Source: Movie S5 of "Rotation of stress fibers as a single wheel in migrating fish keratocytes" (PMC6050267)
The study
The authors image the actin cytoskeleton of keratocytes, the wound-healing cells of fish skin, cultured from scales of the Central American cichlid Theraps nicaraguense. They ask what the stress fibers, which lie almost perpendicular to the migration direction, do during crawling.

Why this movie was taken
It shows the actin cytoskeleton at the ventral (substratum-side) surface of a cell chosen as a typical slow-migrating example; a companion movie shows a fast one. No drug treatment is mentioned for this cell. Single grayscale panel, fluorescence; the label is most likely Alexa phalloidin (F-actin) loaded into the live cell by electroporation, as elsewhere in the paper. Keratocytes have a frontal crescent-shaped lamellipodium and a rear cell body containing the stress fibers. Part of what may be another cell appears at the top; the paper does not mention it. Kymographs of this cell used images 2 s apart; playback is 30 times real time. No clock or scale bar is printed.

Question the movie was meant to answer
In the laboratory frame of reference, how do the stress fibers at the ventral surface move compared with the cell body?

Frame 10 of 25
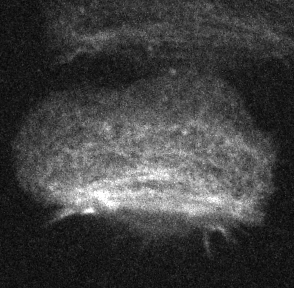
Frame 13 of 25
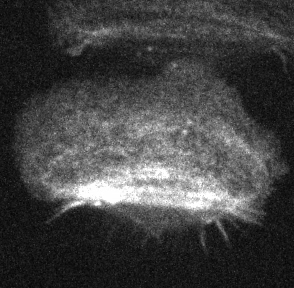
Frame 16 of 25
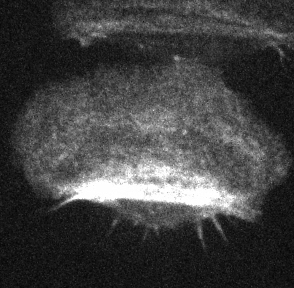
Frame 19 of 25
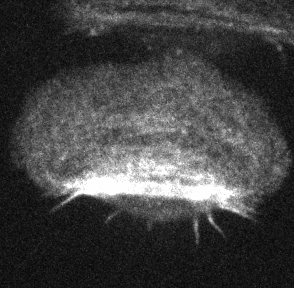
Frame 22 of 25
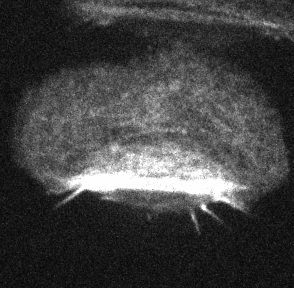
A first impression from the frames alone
Compact actin knots form at retraction-fiber bases and travel toward the cable. Seen: a compact bright knot at the tether corner moves inward and forward, then merges with the cable just as the cable beside it strengthens. Later a retraction fiber near the other corner bends, and a very bright knot develops at the bend. It moves toward the cable while the outer fiber remains straight. The neighbour also carries a bright knob at one rear corner in the middle frames. Inference: when a trailing adhesion yields, slackened filaments may condense into a contractile knot that returns actin to the cable. Recurrence at two corners makes this more than a single event. A buckled fiber seen end-on or overlapping itself could look similar.

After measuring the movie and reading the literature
Bright actin knots on retracting rear fibers
In one crawling fish skin cell, two thin trailing fibers each gave rise to a compact bright actin spot that was drawn towards the cell as the fiber came in; folding or gathering of slack fiber is the likeliest cause but was not tested, and the movie does not show that the spots strengthen the cell's main actin cable.

What cannot be settled comes first. Whether adhesion failed, whether myosin acts, and whether the knots lie in one plane were not testable: there is one actin label, one plane and a saturated cable. The test for cable strengthening did not support the first reader's claim, but it is weak.

A crawling keratocyte leaves thin actin fibers stretched behind its rear corners. In this one cell, two compact bright knots formed. On the left, a tether was drawn onto the cell edge, became a bar and narrowed to a spot that moved inward at about 19 µm/min until it was lost in the cable at frame 14. On the right, a knot arose at a bend in frame 19 and moved in at about 18 µm/min, the fiber tip moving in as well. Both knots gained on the cell's rear edge. The right fiber is therefore drawn in as a whole, with a length that depends on threshold; the knot does not simply run along a fixed outer fiber.

The likeliest cause is slack fiber being folded or gathered, about 60%. In Movie S8, one fiber visibly folds into a hook, though it looks straight again later and leaves no isolated knot. Another S8 fiber has a small base spot. S4 has a brightening elongated bar. S9 has none in the sampled frames. Strictly the compact spot repeats in one of three movies opened, loosely in two. The neighboring fiber in the main movie also came in without a knot, so retraction alone is not sufficient.

Some evidence goes against simple folding. The right fiber's signal rose about 1.5-fold. Edge actin, the nearby cable or focal plane could contribute, and my base mark shifted at onset. The apron sum could not decide. A contractile node stays possible, at about 12%, and purely optical overlap at about 20%.

For the cable, the first merger came with a 5% rise on that side against 28% and 35% elsewhere. Late in the movie, the right side held up better than the rest, but its columns include the second knot. Feeding is not shown.

Fig. 3 and the supplement do not show or mention the knots; Figs 1, 2, 4 and 5 were not opened as images. The nearest opened paper describes buckling and coiling filopodia (PMC8960877). What remains new is two knots in one keratocyte, of modest interest. Myosin and adhesion labels with z-stacks, without saturation, would be the next step.

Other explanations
1. Optical overlap alone: fiber tilted, end-on, or entering the focal plane; about 20%. For: single plane, total signal rises, folding seen in S8. Against: the second knot lasts at least six frames and moves in step with the tip. Cannot be excluded without z-stacks.
2. Contractile node or new local actin assembly; about 12%. For: about 1.5-fold rise in 1 of 2 fibers measured. Against: no myosin or assembly marker; redefined base, nearby cable and swept-in edge actin can contribute.
3. Focus, bleaching or display change; about 5%. For: the cable dims and recovers along its length in frames 8-14, which overlaps the first knot. Against: the second knot forms while the adjacent fiber's total stays level.
4. Knot feeds and strengthens the cable (separate claim); under 15%. For: left knot merges during brightening; right columns hold up better late (-1% versus -8% and -14%). Against: left columns brighten least at the first merger (+5% versus +28% and +35%). Fixed columns, saturation and inclusion of the knot make this test weak in both directions.

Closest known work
Nearest opened: PMC8960877 (passages): filopodial actin shafts bend, buckle, coil and shorten, attributed to twist. Same: an actin bundle buckles and shortens. Differs: filopodia, tethers and collagen, not a keratocyte rear. Left as new: two compact knots drawn in with trailing fibers in one keratocyte; mechanism unknown.
Opened: PMC13578904 (opening passages): myosin-II-independent actin contraction in membrane nanotubes pulled from axons. Differs in structure and in the cofilin mechanism proposed.
Not opened: PMC3086868 (keratocyte shape and adhesion; reading refused at the limit) and PMC4559901 (stress-fiber retraction after laser cutting), seen as search entries only.
Seven searches returned results; an eighth was refused. My first version wrongly said nine. Titles and abstracts of open-access papers only.

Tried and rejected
Missing and cannot be run: myosin, adhesion and membrane markers, z-stack, unsaturated cable signal, and frames after 25 to see whether the second knot merges. Fixed-window tip detection jumped to the cell edge; replaced by a line search at three thresholds, whose results differ. S4 automatic tracking was on other structures before frame 20; only frames 20-25 are used. The apron conservation test was inconclusive. The cable test did not support feeding but is weak. My first version called its pattern opposite to feeding; that was too strong. It also called the S8 end state a bright stub without saying that the fiber looks straight again by frames 73-75. The final search and the reading of PMC3086868 were refused.

